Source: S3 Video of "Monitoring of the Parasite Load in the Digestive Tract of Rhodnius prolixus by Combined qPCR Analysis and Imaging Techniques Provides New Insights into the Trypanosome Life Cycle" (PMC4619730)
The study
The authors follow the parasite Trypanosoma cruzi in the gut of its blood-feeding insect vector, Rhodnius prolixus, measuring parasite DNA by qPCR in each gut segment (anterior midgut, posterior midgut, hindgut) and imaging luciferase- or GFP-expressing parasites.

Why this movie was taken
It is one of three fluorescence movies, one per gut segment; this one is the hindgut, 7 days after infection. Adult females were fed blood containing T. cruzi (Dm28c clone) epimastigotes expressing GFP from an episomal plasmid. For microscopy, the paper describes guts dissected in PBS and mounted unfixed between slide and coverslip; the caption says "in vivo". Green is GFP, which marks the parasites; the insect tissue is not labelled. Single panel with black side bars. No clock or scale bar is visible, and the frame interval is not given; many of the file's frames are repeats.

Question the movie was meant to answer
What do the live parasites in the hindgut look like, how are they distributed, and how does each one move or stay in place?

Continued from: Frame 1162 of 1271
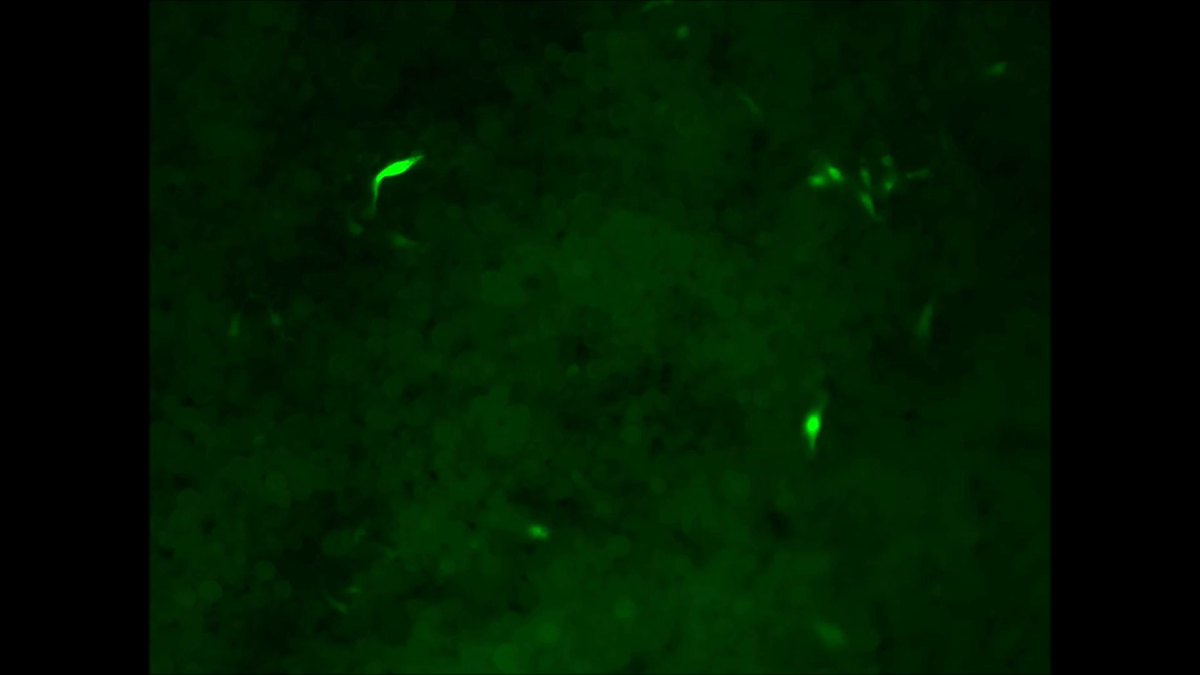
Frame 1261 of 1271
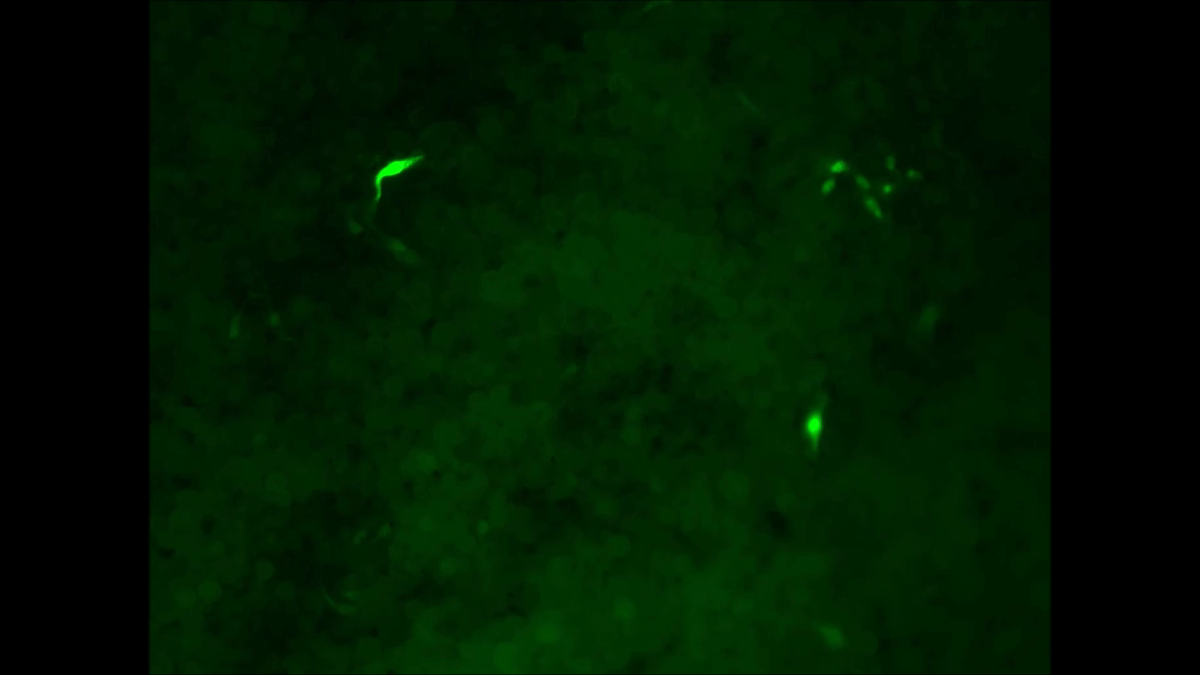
Two hindgut parasites now swim freely across a field of retained ones. The lower mid-field parasite travels past its original spot and away. It starts slowly, lengthens into an oblique spindle, then moves steadily in one direction for several body lengths, faster in the second half, before dimming and leaving focus. Nearby cells hold position, so active swimming is likelier than fluid flow. A faint process extends from its leading end, as expected of a trypanosome pulled by its flagellum. Since it had already wandered from the place it kept for so long, this looks like the end of a gradual departure. It may have released a hold, or never had a firm one.

The parasite that entered at upper right keeps swimming inward for at least four more body lengths, passes beside the loose group and blurs out. It approaches the retained cells without being seen to settle.

The other cells stay. The one below the bright bent cell steepens, then swings back. In the loose group, the outermost spindle shortens to a compact spot, probably turning end-on, while the longest-tethered cell stays a spindle. The lower adjacent body ends upright beneath its partner across a clear gap, making a direct link less likely than nearby anchors.

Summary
In the hindgut, GFP-expressing *T. cruzi* must balance staying against leaving. A beating flagellum can propel a free cell, but if its far end is held, the same beating swings the body around that point. Frame 1 shows sparse, scattered parasites and one loose group. No clock is visible, so times are frame numbers.

Most cells stay. From frame 94 the group's longest-tethered parasite repeatedly folds inward and swings out (172, 454, 532, 832, 1162). The teardrop pauses, then pivots while its faint extension stays near one place (283, 862, 913–973). Many cells shorten, blur and return close by, probably tilting through depth.

A few travel. One slender cell glides through by 34 and is lost by 94. Two others arrive, stay a long time and move off. The lower mid-field parasite slides in near 193–214, keeps one spot to 832, shifts two to three body lengths by 883, drifts back, then swims away (1162–1261). One near the top arrives by 313, stays until about 784 and is gone by 1051. Another crosses from the upper-right edge (1123–1213).

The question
The movie answers partly. Live parasites appear as spindles, teardrops, bent cells and compact spots, some with a thin process, although tilting changes these shapes. They are sparse and uneven: mostly scattered individuals, plus one loose group (frames 1, 244, 532, 1261). Most swing, bend or rock with little net travel (94, 172, 283, 973), and a small pair beyond the bright bent cell hardly moves at all. At least four cells travel in a directed way, two of them after long stays. Flagellar tethering best explains the repeated returns, and the gut tissue itself does not shift, but the anchor, the cuticle and often the flagellum are unresolved. Crowding or coverslip confinement could contribute. One field of a dissected gut cannot establish whole-hindgut distribution, and shape does not securely identify life stage.

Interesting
Two parasites arrived, held one position for over 400 frames and then left, which suggests that retention here is reversible. The stays and departures are clear; attachment is a guess, and identity is less certain while a cell is blurred. Both began to leave between about 784 and 841, so a shared local disturbance is possible. In other work, first contact is thought to involve the flagellum tip and to be weak, and parasites detach from the rectal cuticle as they become metacyclic [PMC6544316]. Fast volumetric imaging with labelled flagella and cuticle could separate brief contacts from detachment.

Group members pivot separately yet stay together for the whole movie. Near the bright bent cell, processes of two neighbours also converge on its lower end. Both could be shared attachment patches or families of recent daughters. Persistence is clear; the cause is a guess. Mixing parasites of two fluorescent strains would test kinship, and electron microscopy could show the attachment sites.

The teardrop alternates long stillness with abrupt swings, while the cell below the group moves often. Tethered parasites may differ in flagellar activity, perhaps with stage or attachment. The contrast is moderately secure; its meaning is not. Tracking flagellar beating in 3D, then staining the same cells' kinetoplast and nucleus to identify stage, would test this.

